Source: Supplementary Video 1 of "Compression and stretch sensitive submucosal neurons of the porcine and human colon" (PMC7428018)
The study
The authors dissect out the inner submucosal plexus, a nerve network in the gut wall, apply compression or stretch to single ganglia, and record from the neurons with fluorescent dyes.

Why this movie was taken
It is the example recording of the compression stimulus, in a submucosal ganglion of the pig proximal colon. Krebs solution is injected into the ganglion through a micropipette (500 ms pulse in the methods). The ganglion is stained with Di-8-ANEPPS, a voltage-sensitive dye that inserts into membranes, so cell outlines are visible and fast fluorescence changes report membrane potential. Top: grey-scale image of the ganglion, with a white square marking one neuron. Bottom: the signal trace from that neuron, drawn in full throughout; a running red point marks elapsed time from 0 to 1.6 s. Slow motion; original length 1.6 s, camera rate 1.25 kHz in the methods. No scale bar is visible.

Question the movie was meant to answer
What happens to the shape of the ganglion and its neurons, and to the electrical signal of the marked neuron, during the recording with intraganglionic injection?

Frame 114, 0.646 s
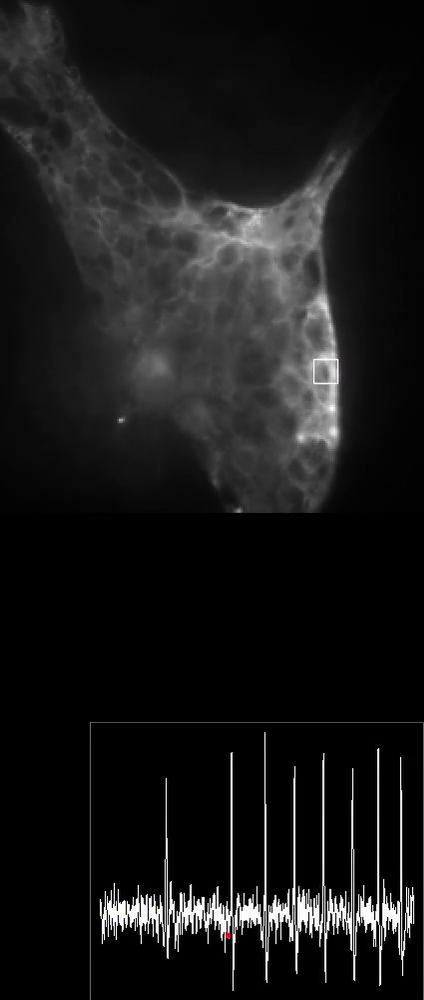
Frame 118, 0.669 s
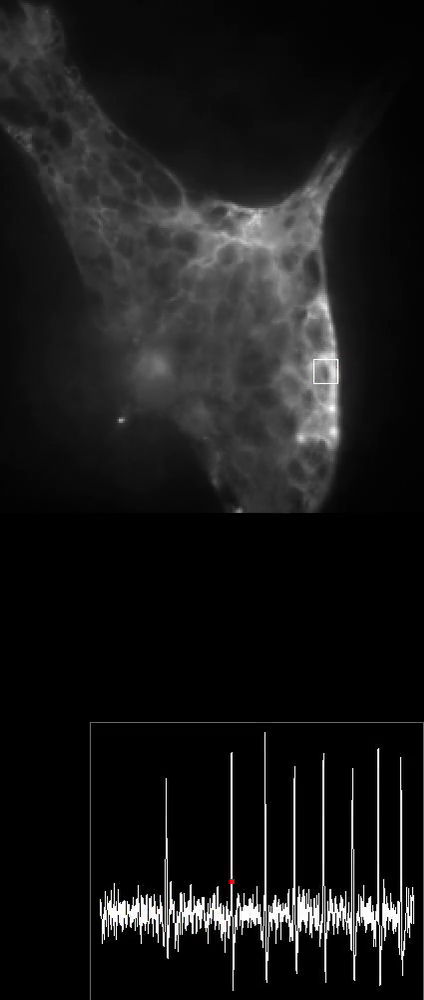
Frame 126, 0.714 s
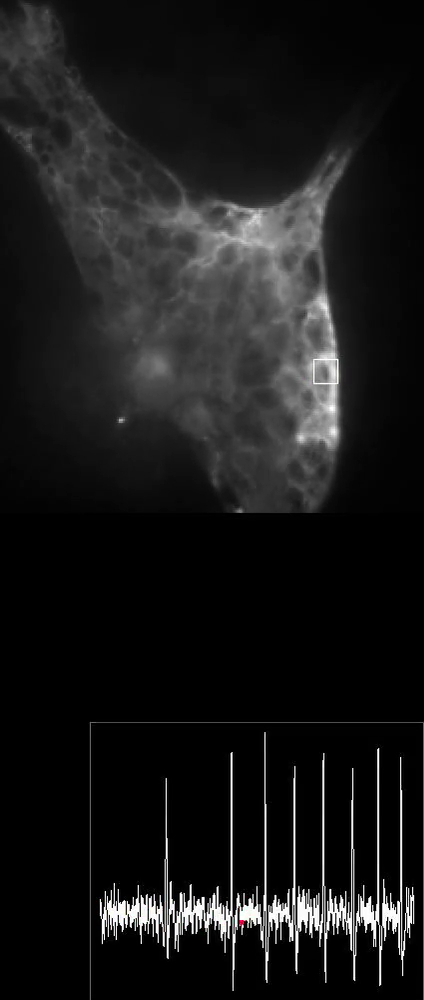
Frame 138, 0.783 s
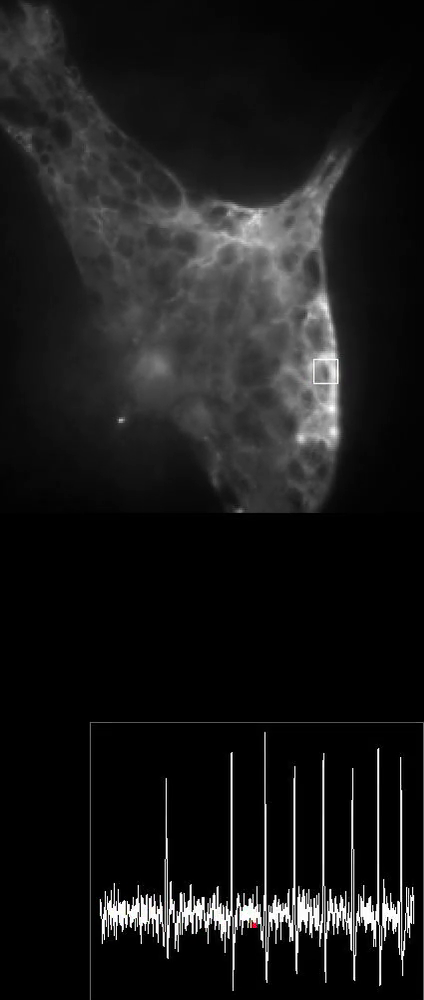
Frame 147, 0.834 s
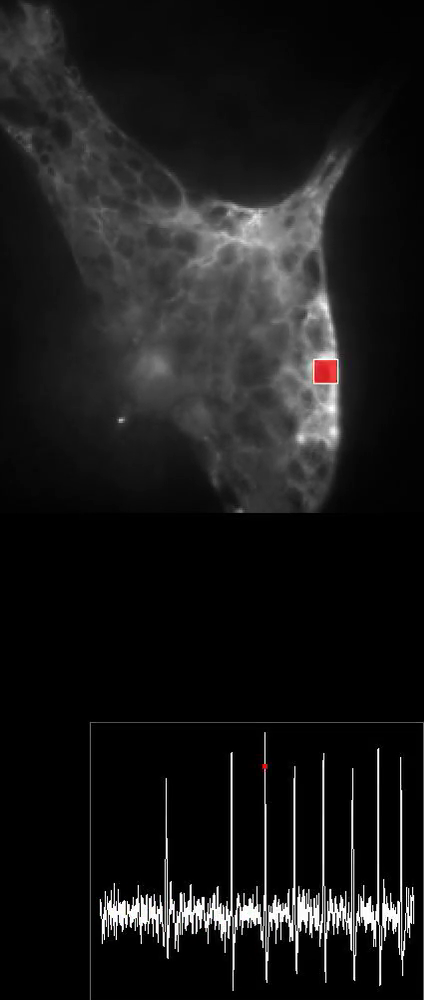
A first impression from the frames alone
Most of the firing comes with and after unloading: one spike during loading, none during the hold, seven from the recoil onward. Seen: the marked neuron fires once at about 0.34 s while the ganglion is being deformed and stays silent through the held deformation. It then fires seven spikes from about 0.67 s, some 40 ms after the tissue starts to return. From other work: cultured myenteric neurons can fire again when a probe is withdrawn (PMC4569744). Inference: this submucosal neuron may respond more strongly to release than to compression, which would be unexpected in an example recording of a compression response. A delayed synaptic or intrinsic response to the loading would give the same order.

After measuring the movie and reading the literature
Pressed gut neuron fires mostly after pressure drops
When fluid was injected into one pig gut nerve cluster, the one neuron shown fired once as the tissue was deformed, paused, then fired seven times in a slowly quickening train that began as the tissue started to spring back; one recording cannot tell whether the springing back caused it.

The test that would settle this, changing the hold time and watching whether the train moves, cannot be run on one neuron in one sweep. What follows is about timing, not cause.

The timing is real. Picture and trace share one clock to about 13 ms. The lower ganglion first moves at 0.26-0.29 s. The marked neuron fires at 0.333 s, pauses, and fires again at 0.665 s, 36-51 ms after the main recoil. In a grid of moving patches, 30 of the 40 with a usable fit begin to recoil 15-80 ms before that spike. Six more spikes follow up to 1.53 s. So 7 of 8 spikes come after the start of unloading.

Several measurements go against a simple release response. Only 1 of the 7 late spikes lies in the fast recoil. A median 78% of the deformation remains when the train starts and 20% at its end. Intervals shorten from 0.169 to 0.117 s (one-sided exact p 0.008) while motion dies away; a detector of release speed should slow down (inference). The silent hold is weak too: loading reaches the slowest patches at 0.46 s, leaving about 0.14 s of fixed deformation, no longer than one later interval. The first spike coincides with the fastest nearby motion. A slow response to the loading, meeting recoil by chance, is therefore as likely as release (about 40% each).

Firing on release is not new. The same group found equal rates for loading and unloading in mouse myenteric ganglia (PMC3388088) and responses to both in culture (PMC4569744). The source paper plots related patterns without comment: 3 of 6 spikes in Fig. 4a and 2 of 5 in Fig. 7a come late, though neither is as late-weighted as here.

What the movie adds is a small correction. Its legend says that the neuron fires a burst shortly after injection onset. In fact one spike does, and seven follow the start of recoil. The paper's burst frequency, spikes over discharge duration, cannot separate the two. Re-sorting existing traces by phase would be a cheap first check; varied hold times, with and without synaptic blockade, would decide. I rate this a new case of a known kind, limited to this one submucosal neuron.

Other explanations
1. Delayed or slowly building excitation from the loading (slow synaptic input, intrinsic depolarisation, injected fluid), meeting recoil by chance: about 40%, as likely as the main reading. For: accelerating regular train about 0.40 s after first motion, continuing with residual deformation. Against: needs a coincidence of roughly 8%; late-onset firing is reported in some myenteric neurons but mostly rapidly adapting. Synaptic block left mouse responses unchanged but cut gastric responders from 22% to 14%; untested here.
2. Firing suppressed during the hold and freed by release: about 10%. For: AH neurons stopped firing on soma distortion (Kunze 2000, cited in PMC4602087). Against: not seen in other studies; no baseline firing here to suppress; hold short. Overlaps with the main reading.
3. Spontaneous firing: about 8%. For: baseline only 0.265 s, and a regular 0.33 s rhythm would leave it empty 20% of the time. Against: firing at the later intervals could not leave it empty if regular; 17 spontaneous cells in 25 gastric ganglia.
4. Motion or display artefact: about 2% for the train, perhaps 15% for spike 1 alone (judgement). Late spikes are sharp while tissue is nearly still. Losing spike 1 would leave 7 of 7 late, and would remove the loading response.

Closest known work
Nearest: PMC3388088 (opened), mouse myenteric neurons in intact ganglia, same group. Retracting a von Frey hair evokes the same spike frequency as pressing it (1.4 vs 1.4 Hz, 20 neurons). Same: release excites. Differs: myenteric, probe, equal rather than late-weighted, no accelerating train reported. After injection their last spike came at a median 389 ms (ileum) or 1,067 ms (colon) from onset; here at about 1.27 s, which is inside the colon quartiles (409-1,482 ms).
PMC4569744 (opened): cultured myenteric neurons fire on loading and unloading at similar frequencies.
PMC4630284 (opened): injection in guinea-pig stomach; 73% rapidly, 25% slowly, 2% ultra-slowly adapting. By that index this neuron scores 1.8, but from a shorter record.
PMC4602087 (opened by keyword): review; AH neurons silenced by soma distortion.
Source PMC7428018: Figs 4a and 7a.
Left as new: one submucosal pig neuron with 7 of 8 spikes after recoil onset and a quickening train. Eight searches found no paper on release firing in submucosal neurons; that is not proof of absence.

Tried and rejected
Strain of the marked cell: kymographs and crops cannot measure it under the square and compression; this does not show the cell was undeformed.
Whole-picture difference as motion: mixes in a brightness fall of about 10% and jumps at red frames; replaced by patch displacement.
Grid of patches: 10 of 50 gave no usable recoil hinge and 4 never half recovered. The lower-cell brightness fit failed.
My earlier phase split put 'loading' at 0.265-0.35 s; the grid shows loading reaching 0.46 s in the slowest patches, which weakens the silent hold.
Chance estimate of 8% depends on a window chosen after seeing the data (4% with the longer window).
Raw-pixel spikes: not attempted, since the movie keeps about one camera frame in seven and is compressed. Splice check: no identical frames. One search for slow synaptic responses returned nothing relevant.

